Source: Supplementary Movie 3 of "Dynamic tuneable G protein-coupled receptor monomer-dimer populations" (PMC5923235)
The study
The authors use single-molecule and ensemble FRET, DEER spectroscopy and simulations to test whether and how a G protein-coupled receptor, neurotensin receptor 1 (NTS1), associates with itself in a membrane.

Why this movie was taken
It is one of the single-molecule FRET recordings. There are no cells: rat NTS1, made in E. coli and purified, is placed at low density in an artificial planar lipid bilayer (DPhPC droplet interface bilayer). Each receptor carries a dye at the intracellular end of transmembrane helix 4 (T186C), either Cy3 (donor) or Cy5 (acceptor), with more Cy5 than Cy3; some receptors are unlabelled. TIRF microscopy with a 532 nm laser that excites the donor. Single panel, two channels overlaid: green is Cy3 donor emission; red is Cy5 acceptor emission, expected when donor and acceptor are within a few nanometres (Förster radius 5.4 nm). 30 ms per frame, 101 frames, described as real time. The view is coarsely pixelated; no clock or scale bar is visible in the frames seen.

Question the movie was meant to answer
How do the position and the donor and acceptor signals of individual receptor spots behave over time?

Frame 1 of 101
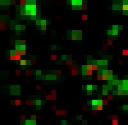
Rat neurotensin receptor 1, a seven-helix GPCR that in neurons binds the peptide neurotensin and signals mainly through Gq, sits here in a bare DPhPC bilayer with no cytoskeleton or scaffold to gather it. Receptors in a fluid bilayer normally diffuse laterally, so any lasting partnership must come from contacts between the receptors themselves, perhaps helped by lipid. The dye at the intracellular end of helix 4 makes such contact readable: when a Cy3 and a Cy5 receptor come within a few nanometres, Cy3 passes energy to Cy5, so donor emission falls as acceptor emission rises. The recording can test whether such pairs form, persist or separate.

At this moment the receptors are scattered, and many spots emit mainly from Cy3. These may be monomers, but also receptors paired with an unlabelled, Cy3-bearing or bleached partner, or in an interface that holds the dyes far apart. In a few places, strong Cy5 emission overlaps or adjoins Cy3, as expected if some receptors are already close enough for FRET. Isolated single-pixel Cy5 signals are weaker evidence, since noise or direct Cy5 excitation could produce them. One frame cannot show motion or separate stable dimers from brief encounters; that needs donor and acceptor signals travelling together.

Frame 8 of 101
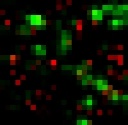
The receptors are diffusing laterally, as expected for proteins held only by a fluid bilayer: over about 0.2 s one bright Cy3 receptor spot travels from the top edge toward the upper right in small, uneven steps, while another near the upper left drifts less. Both stay mainly in donor emission, so neither shows sustained close contact with an active Cy5 partner.

Beside the crowded group of receptors, one spot behaves more like a FRET pair. Strong Cy5 emission with little Cy3 spans several adjoining pixels, shifts slightly over successive frames with a mixed signal, then weakens by now as donor emission nearby becomes relatively stronger. A complex probably held the dyes close for several frames; its apparent loss of FRET could mean separation, but also Cy5 blinking or bleaching, or a neighbour moving in. Near the right edge, a second spot shifts from mixed to mostly Cy5 emission, suggesting that energy transfer fluctuates. Neither yet gives a reliable dimer lifetime.

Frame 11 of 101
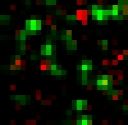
A new FRET candidate appears near the top of the bilayer: within about 60 ms, scattered Cy5 signal gives way to a compact, strongly Cy5-emitting spot several pixels across. It first abuts a bright Cy3 receptor, then lies slightly apart from it with almost no donor emission. Because that neighbour stays bright, it is probably not the donor; more likely the complex carries its own, efficiently quenched Cy3, although direct Cy5 excitation remains possible.

In the crowded group the balance shifts the other way. A mixed Cy3–Cy5 spot weakens in Cy5 and is replaced two frames later by brighter Cy3 emission, as expected if dyes move apart or Cy5 goes dark, though a neighbour's arrival could look similar. Near the left edge, Cy5-rich emission with some Cy3 persists through all four frames, drifting only slightly, which favours a pair lasting at least 90 ms over random noise. The bright upper-left receptor drifts but remains donor-dominated.

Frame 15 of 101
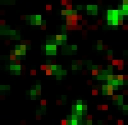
The Cy5-rich complex near the top holds together for most of this interval while the bright Cy3 receptor beside it diffuses away toward the right edge. This strengthens the view that the neighbour was not its donor. The complex stays compact and strongly Cy5-emitting for roughly 90 ms more, shifting only slightly; at the last frame its Cy5 dims and spreads as weak Cy3 emission appears in and beside it. The dyes may be moving apart or fluctuating in distance, but one frame cannot establish dissociation.

The left-edge pair, Cy5-rich at first, becomes mixed, then relatively donor-rich. Energy transfer may be falling, though a faint Cy3 receptor lay just above and could have drifted in.

Two donor receptors dim without a matching Cy5 rise: the upper-left one between frames 13 and 14, and the central one at the same step. Cy3 bleaching or blinking is more likely there than new FRET, although the central one may also have moved into the crowded group.

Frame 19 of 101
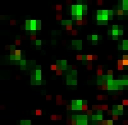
The complex near the top keeps its own Cy5 signal while a Cy3 receptor brightens beside it, so its apparent loss of energy transfer is doubtful. Its dimming at frame 15 was temporary: Cy5 is strong again at frames 16 and 17 and weakens through frames 18 and 19. Cy3 rises over the same frames, which alone would suggest a quenched donor being released. But the Cy3 centre lies about one spot-width above the Cy5 centre from frame 17 on, and the two drift side by side. Since dyes within a few nanometres should appear at the same place, this favours a neighbouring donor receptor, perhaps from the top edge, alongside a pair whose Cy5 is fluctuating. Separation of the pair remains possible.

At the right edge, the Cy5-emitting spot instead gains Cy3 while staying bright in Cy5, suggesting a donor receptor's arrival, whether in true contact or just optical overlap. The bright upper-right spot resolves into two diverging donor receptors; Cy3–Cy3 proximity gives no Cy5 signal, so prior contact is unknowable.

The upper-left receptor brightens again, so its earlier dimming was probably blinking or fluctuation, not bleaching.

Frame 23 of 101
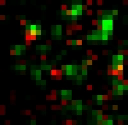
The upper-left receptor, donor-dominated until now, may be meeting a Cy5 partner. Weak Cy5 overlaps its lower side from frame 20, and by frame 23 strong Cy5 emission spans several pixels just below, with a mixed signal between. Its Cy3 stays bright, so energy transfer is at most partial; a separate, already quenched pair drifting alongside would look similar.

Near the centre, well to the left of the crowded group, weak Cy5 becomes strong at frame 22 and persists at nearly the same place, with separate Cy3 receptors on either side. Two frames make a candidate pair, not a lifetime. The right-edge complex loses most of its Cy5 around frame 21, then regains a mixed signal, so its FRET loss was reversible or another complex moved in. The left-edge pair fades in both signals, leaving its fate unclear.

At the upper right, the two donor receptors seen diverging approach each other again as a third nears, consistent with undirected diffusion. They show no clear Cy5 rise, but contact between Cy3 receptors would be silent.

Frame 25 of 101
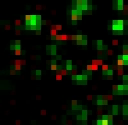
The upper-left receptor's suspected Cy5 partnership is not sustained. The strong Cy5 beside it is gone one frame later while its Cy3 spreads brighter over more pixels, and it stays donor-dominated at frame 25. Brief contact followed by separation would fit, but so would Cy5 blinking or a separate pair that went dark or moved off.

At the right edge, the complex strengthens: at frame 24 Cy5 and mixed emission fill a compact patch below a Cy3 receptor. A frame later most of this Cy5 has faded, yet the Cy3 neighbour stays bright. Energy transfer there again rises and falls within tens of milliseconds, though the crowding prevents assigning donor to acceptor.

Inward from that complex, one strong Cy5 pixel at frame 24 becomes a scattered group at frame 25, a tentative new candidate. The pair near the centre persists: its Cy5 weakens by about a third but stays compact and drifts slightly downward, away from the Cy3 receptors beside it. Its lasting Cy5 suggests that it carries its own, well-quenched donor.

The upper-right donor receptors separate again, arguing against a lasting complex between them.

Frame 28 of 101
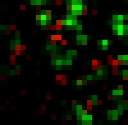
Several receptor complexes now hold close contact for the whole 90 ms, so FRET here is not limited to single-frame encounters. Inward from the top edge, Cy5 emission persists through all four frames: it scatters and dims at frame 26, becomes compact and strong at frame 27, and by frame 28 appears as two nearby patches, the upper one adjoining a bright Cy3 receptor. Little Cy3 emerges within it, suggesting an efficiently quenched donor, though the split could mean a second complex arriving.

The pair near the centre also survives, dimmer, and steps downward below the Cy3 receptors there with almost no Cy3 of its own by frame 27. If it is one complex, it has lasted about 180 ms. The tentative candidate inward from the right edge persists too, wandering only slightly. At the right edge itself, Cy3 dims at frame 28 as adjacent Cy5 brightens, as expected if energy transfer rises, although the donor may be leaving the view.

The left-edge location again shows Cy5 beside Cy3, so its pair may have fluctuated rather than disappeared. The upper-left receptor drifts rightward, still donor-dominated; Cy5 beside it at frame 27 is too brief to show partnership.

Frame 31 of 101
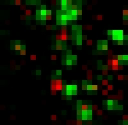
Energy transfer in several complexes is fluctuating rather than simply switching on or off. Near the top, the two Cy5 patches fade to one weak mixed signal at frame 29, then a single compact, strongly Cy5-emitting spot returns and lasts to frame 31. The dyes may have shifted apart and back, or Cy5 blinked; the split gave no lasting second complex. The right-edge complex dims at frame 30 and recovers similarly.

The pair that drifted down from the centre, now below the central donor receptors, moves only a little over all four frames and brightens at the end, supporting a pair with well-quenched Cy3. The bright Cy3 receptor beside it arrives only at frame 31, so it is probably not the donor.

The candidate inward from the right edge loses Cy5 as Cy3 appears, though a donor receptor just below may have moved in. Below the bright upper-right receptors, a donor dims and gains a mixed signal for two frames, perhaps partial transfer.

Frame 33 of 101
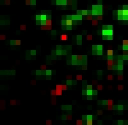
Two complexes keep their close contact while nearby donor receptors rearrange, which supports real partners over chance overlap. Below the central donors, the strongly Cy5-emitting spot drifts only slightly and outlasts its bright Cy3 neighbour, which is gone by frame 32. That strengthens the view that the neighbour was not its donor. The spot's own Cy5 weakens by frame 33 without a clear Cy3 rise, so the dimming gives little evidence of separation. The complex near the top also persists, shrinking to one bright Cy5 pixel.

The right-edge complex loses Cy5 over both steps. Mixed and Cy3 emission now lie around it, but with several receptors there, reduced transfer cannot be told from neighbours moving.

The dense Cy3 group at the top thins and spreads within 60 ms, suggesting that much of it was passing neighbours rather than a fixed cluster. The donor with possible partial transfer dims, then returns nearly purely Cy3, so any contact was probably brief.

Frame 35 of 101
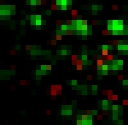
A central receptor spot gains Cy5 beside a Cy3 receptor, a candidate for a new contact. Mainly Cy3 at frame 33, the site carries both signals at frame 34 and shows a mainly Cy5 patch at frame 35. The Cy3 does not fall in step, however: it persists about half a spot-width away and is no dimmer at frame 35 than at frame 33. Without a donor decrease, a separate Cy5-emitting pair drifting alongside a donor is as likely as energy transfer switching on.

Inward from the right edge, mixed emission spreads and then turns strongly Cy5 in several pixels. A nearby donor dims and may have joined, but crowding hides which dyes are coupled.

The complex near the top goes the other way, falling to a weak mixed signal without a matching Cy3 rise, so Cy5 blinking is as plausible as separation. The pair below the central donors dims but stays compact, extending its close contact to roughly 400 ms if it is the pair first seen near the centre.

The bright upper-right donors converge into one patch; they may only be overlapping optically.

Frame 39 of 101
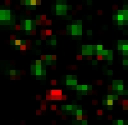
Inward from the right edge, a complex passes through a brief high-transfer state and then loses it. Its scattered mixed signal gathers into a compact, strongly Cy5-emitting patch at frame 36, breaks up with Cy3 in between a frame later, and is mostly Cy3 by frame 38. Falling acceptor with rising donor over about 60 ms fits dyes moving apart, though Cy5 going dark or neighbouring donors moving in remain possible.

The pair below the central donors is the opposite case. It dims at frame 37, then brightens strongly by frame 39 with almost no Cy3 and little drift, extending its intermittently bright close contact to about 510 ms, if it is the same pair throughout.

The central Cy5 candidate fades within two frames without a clear Cy3 rise, so lasting association is unsupported. Toward the left edge, a weak mixed spot turns strongly Cy5, then mixed again, a new candidate. The merged upper-right donors separate at frame 36, favouring optical overlap or a passing encounter.

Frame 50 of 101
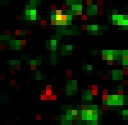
The most durable close contact so far belongs to the pair below the central donors. Its Cy5 dims at frame 41, recovers, and stays strong through most of frames 42 to 50 with almost no Cy3, bringing the intermittent association to about 840 ms if it is one complex. It wanders with steps similar to those of traceable donor receptors, so nothing marks it as a trapped or much larger assembly; without donor recovery, directly excited Cy5 is still not excluded.

Two other complexes keep donor and acceptor close together but fluctuate. Toward the left edge, a mixed spot becomes strongly Cy5 at frame 45, remains Cy5-rich to frame 48, then weakens beside Cy3. In the centre, Cy5 and Cy3 adjoin or mix from frames 43 to 48 before both fade.

Near the top, the earlier complex's Cy5 is strong at frame 43 and weak by frame 46, as bright Cy3 receptors spread inward from the edge. At frame 47 strong Cy5 adjoins one of these donors, and by frames 49 and 50 one spot is bright in both signals. Partial transfer in a new encounter is possible, but so is the surviving FRET pair overlapping separate donors.

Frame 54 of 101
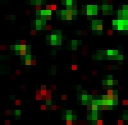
Near the left edge, a receptor complex shows energy transfer rising and falling without clear loss of the partnership. A mostly Cy3 spot with weak Cy5 becomes mixed, then Cy5-rich at frame 52, strongly Cy3 at frame 53 and mixed again by frame 54, almost in place. Such opposite changes within 30–60 ms fit dyes changing distance or orientation in one complex, or brief separation and rebinding. Cy5 blinking could also contribute.

The doubly bright spot near the top loses its Cy5 by frame 52, leaving Cy3 that does not brighten. This fits a passing encounter or overlap better than a lasting pair, though Cy5 may have gone dark.

The pair below the central donors dims without clear donor recovery, extending its association to about 960 ms if it is one complex. Toward the lower right, donor receptors gather and Cy5 and mixed emission appear among them at frames 53–54, suggesting new close contacts, though crowding hides which dyes are coupled.

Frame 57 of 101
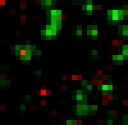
Two complexes keep donor and acceptor close through all four frames, in different FRET states. Near the left edge, Cy3 and Cy5 stay side by side, and both brighten at frame 56 before dimming to a mixed core ringed by Cy3. A rise in both is not the opposite change expected from shifting transfer alone, so a donor receptor trailing beside the pair probably overlaps it. The pair below the central donors instead regains compact, strong Cy5 with almost no Cy3, extending its association to about 1.05 s if it is one complex; its earlier dimming was therefore reversible.

Near the centre, a lone Cy5 signal drifts steadily downward, carries some Cy3 at frame 56 and stays Cy5-rich at 57, making it a new mobile pair candidate.

The suspected lower-right contacts weaken as Cy3 and Cy5 become more separate, favouring passing encounters, though crowding leaves this uncertain. Donors near the top gather into an elongated patch with little Cy5, so their closeness gives no evidence of Cy3–Cy5 contact.

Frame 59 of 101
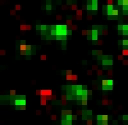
Close contact continues in two complexes while nearby donor receptors keep moving. The pair below the central donors broadens and strengthens in Cy5 emission with almost no Cy3, extending its association to about 1.1 s if it is one complex. Donor and acceptor probably remain close, though the wider signal could include a second Cy5-bearing receptor, and directly excited Cy5 remains possible.

Near the left edge, most of the surrounding Cy3 fades by frame 59, leaving a mixed core almost in place. This supports an overlapping donor having moved away or gone dark, with partial transfer persisting in the pair. The central mobile candidate survives as Cy5-rich emission with a little Cy3, but its steady downward drift has stopped, as expected for a random walk.

The elongated donor patch near the top loses its upper part at frame 58, while its lower part carries on and becomes a compact, bright Cy3 spot at frame 59. Donor receptors may have drawn together there, a contact that Cy3–Cy3 labelling cannot show, or one passed on or went dark and the other simply brightened. A Cy3 receptor brightening at the lower left, trailing emission toward the edge, probably diffused in, though recovery from blinking is possible.

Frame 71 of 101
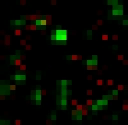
The long-lived pair below the central donors loses energy transfer at last. Its Cy5 stays compact with almost no Cy3 through most of the interval, though uneven, and is still clear at frame 69. At frame 70 Cy5 falls to less than half and a Cy3 signal appears beside it, about a spot-width from the pair's last position; by frame 71 only the Cy3 receptor remains, with faint Cy5. That is the missing donor recovery, favouring FRET over direct Cy5 excitation and putting the association at about 1.4 s if one complex. The partners may have separated, or Cy5 bleached or blinked. A donor drifting in is less likely, since none was nearby at frame 69 and a new, lasting donor turns up that close to an empty site by chance only about one time in ten.

The central mobile candidate survives a dim phase, turns strongly Cy5 at frame 69, then moves on and weakens. The left-edge pair swings between mixed and Cy5-rich states as it drifts downward. Inward from the right edge, a donor-rich spot repeatedly carries some Cy5, suggesting intermittent partial transfer.

The broad donor patch nearby breaks up by frame 63, fitting passing neighbours, while the bright upper-left receptor hardly moves and remains donor-dominated.

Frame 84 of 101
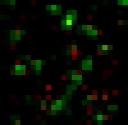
A central receptor complex keeps donor and acceptor close for at least the 390 ms sampled. Its compact Cy5 spot drifts only slightly, repeatedly with a Cy3-containing pixel beside or within it, and is still Cy5-rich at frame 84. A donor receptor approaches by frame 73 and then moves away below while the Cy5 persists, so that neighbour is probably not its main donor. The complex is likely the earlier mobile candidate, now moving less.

Where the long-lived pair lost transfer, a receptor remains donor-dominated as it drifts inward for about 0.4 s, with a one-frame mixed signal at frame 76 and weak Cy5 nearby at the end. It takes longer steps than the pair did. This fits separation or Cy5 bleaching better than a one-frame blink, although replacement by another receptor is possible; the added mobility leans weakly toward a lost partner.

The bright upper-left donor signal broadens at frame 73, then about three quarters of the local Cy3 emission vanishes within one frame, with no lasting Cy5 rise. Cy3 going dark explains that better than receptors dispersing.

Inward from the right edge, a donor carries or adjoins weak Cy5 from frames 80 to 84, suggesting partial transfer in a new encounter. The left-edge pair is strongly Cy5 at frame 73, then becomes untraceable.

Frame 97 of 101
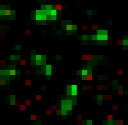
Few receptors now keep donor and acceptor in sustained close contact. The central complex is strongly Cy5 at frame 85, weakens and scatters at frame 86 and is gone by frame 88, without Cy3 appearing in its place. That lack of donor recovery gives no evidence of separation; both dyes may have gone dark, or the complex may have moved away. The donor inward from the right edge keeps some mixed signal until about frame 91, fitting partial transfer, then becomes untraceable near brighter Cy3 receptors.

Below the centre, Cy3 receptors form elongated, shifting groups with only brief Cy5. Their repeated closeness could reflect Cy3–Cy3 contact, which is silent here, or merely crossing paths. At the top, a receptor spot is bright in both signals at frame 95, then broadens into mostly Cy3; the brevity favours a passing encounter or overlap. Compact, bright Cy5 spots have fallen from about two per frame in the first 1.8 s to about one in every seven frames, while bright Cy3 spots have roughly halved. Loss of live dyes, acceptors most of all, probably explains much of this, so it does not show that association has declined.

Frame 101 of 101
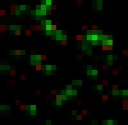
The receptors end the recording still diffusing and meeting, with no sustained Cy3–Cy5 contact in these last 120 ms. The broad donor patch at the top carries one strongly mixed spot at frame 98, then spreads into a chain of separate Cy3 receptors by frame 100. This fits a brief partial-transfer encounter or overlap among neighbours. The upper-right donors separate by frame 99 and draw together again. Cy5 near them is fleeting: weak at frame 98, a single bright pixel above the left-hand donor at frame 99, gone at 100, and back beside the right-hand donor at the last frame. None of it stays with one receptor, so it does not show partnership. Below the centre, the elongated Cy3 group dims and stretches without matching Cy5, so it looks like loosely spaced receptors rather than a fixed assembly.

Over the whole movie, candidate pairs ranged from single-frame contacts to one lasting about 1.4 s, if it was one complex, with energy transfer often fluctuating. That is consistent with reversible, possibly flexible receptor association, although dye blinking, bleaching and crowding prevent reliable lifetimes from this view alone.

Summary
Purified neurotensin receptor 1 molecules diffuse in a lipid bilayer with no cell machinery to gather them, so partnerships must arise from contacts between the receptors, perhaps with help from lipid. When Cy3 and Cy5 receptors come within a few nanometres, energy transfer quenches Cy3 and lights up Cy5. Over about 3 s most visible receptors stayed donor-dominated, moving in small, uneven steps and often meeting and parting. Some Cy5-rich spots lasted for many frames. The longest appeared near the centre at about 0.65 s, drifted down below the central donors and held compact Cy5, with almost no Cy3 for most of that time, until about 2.05 s. Within two frames its Cy5 then vanished and a Cy3 receptor appeared at nearly the same place and stayed visible for about 0.4 s: the end of energy transfer in a probable dimer. A left-edge complex switched repeatedly between mixed, Cy5-rich and Cy3-rich states around 1.5–1.6 s. Compact Cy5 spots became rare in the last 0.6 s, probably in large part because dyes had bleached. This behaviour is consistent with reversible association, but dye blinking, bleaching and overlap could account for parts of it.

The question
The movie answers the question partly. Receptor positions change by irregular lateral diffusion; the long-lived pair took steps similar to those of other receptors. Signals range from steady donor emission to mixed or Cy5-rich emission that lasts from one frame to about 1.4 s. Donor and acceptor change in opposite directions, as FRET predicts, most clearly when the longest candidate ends (frames 69–71), and also at the left edge (52–54) and inward from the right edge (36–38). Near the top (frames 15–19) and in the centre (33–35) the Cy3 and Cy5 lay apart or did not change oppositely, so overlap is as likely there. Reliable dimer lifetimes cannot be read: crowding breaks identities, few events are complete, and Cy5 blinking or bleaching also restores Cy3. For scale, resting dopamine D2 receptors in living cells pair for about 68 ms on average [PMC5913388], so 1.4 s would be long if this were one complex, though the conditions differ.

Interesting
First, the left-edge complex changed transfer level almost in place (frames 50–54). The receptors may shift or rotate at a flexible interface rather than separate. Confidence is low to moderate, since Cy5 may blink. Alternating-laser excitation would confirm live Cy5, and labels on other helices would test whether distances change in a coordinated way.

Second, the receptor left after the longest pair lost transfer took longer steps than the pair had (frames 70–84 against 23–69). Losing a partner would free it, whereas Cy5 bleaching would not; but membrane theory predicts only a modest speed-up, and this is one track. Confidence is low. Comparing diffusion with FRET state over many tracks, with photobleaching step counts, would separate these.

Third, Cy3 receptors formed elongated groups with little sustained Cy5 (frames 57–59 and 88–101). One gave way to a compact, bright spot that hardly moved for about 0.4 s, then lost most of its emission in one frame. It could be a Cy3–Cy3 contact, which is silent here, or a single receptor held at a bilayer defect; abrupt loss suits one dye better than several. Confidence in clustering is low. Comparing encounter times with simulated non-interacting diffusers, and with a monomeric membrane protein at matched density, would test this.

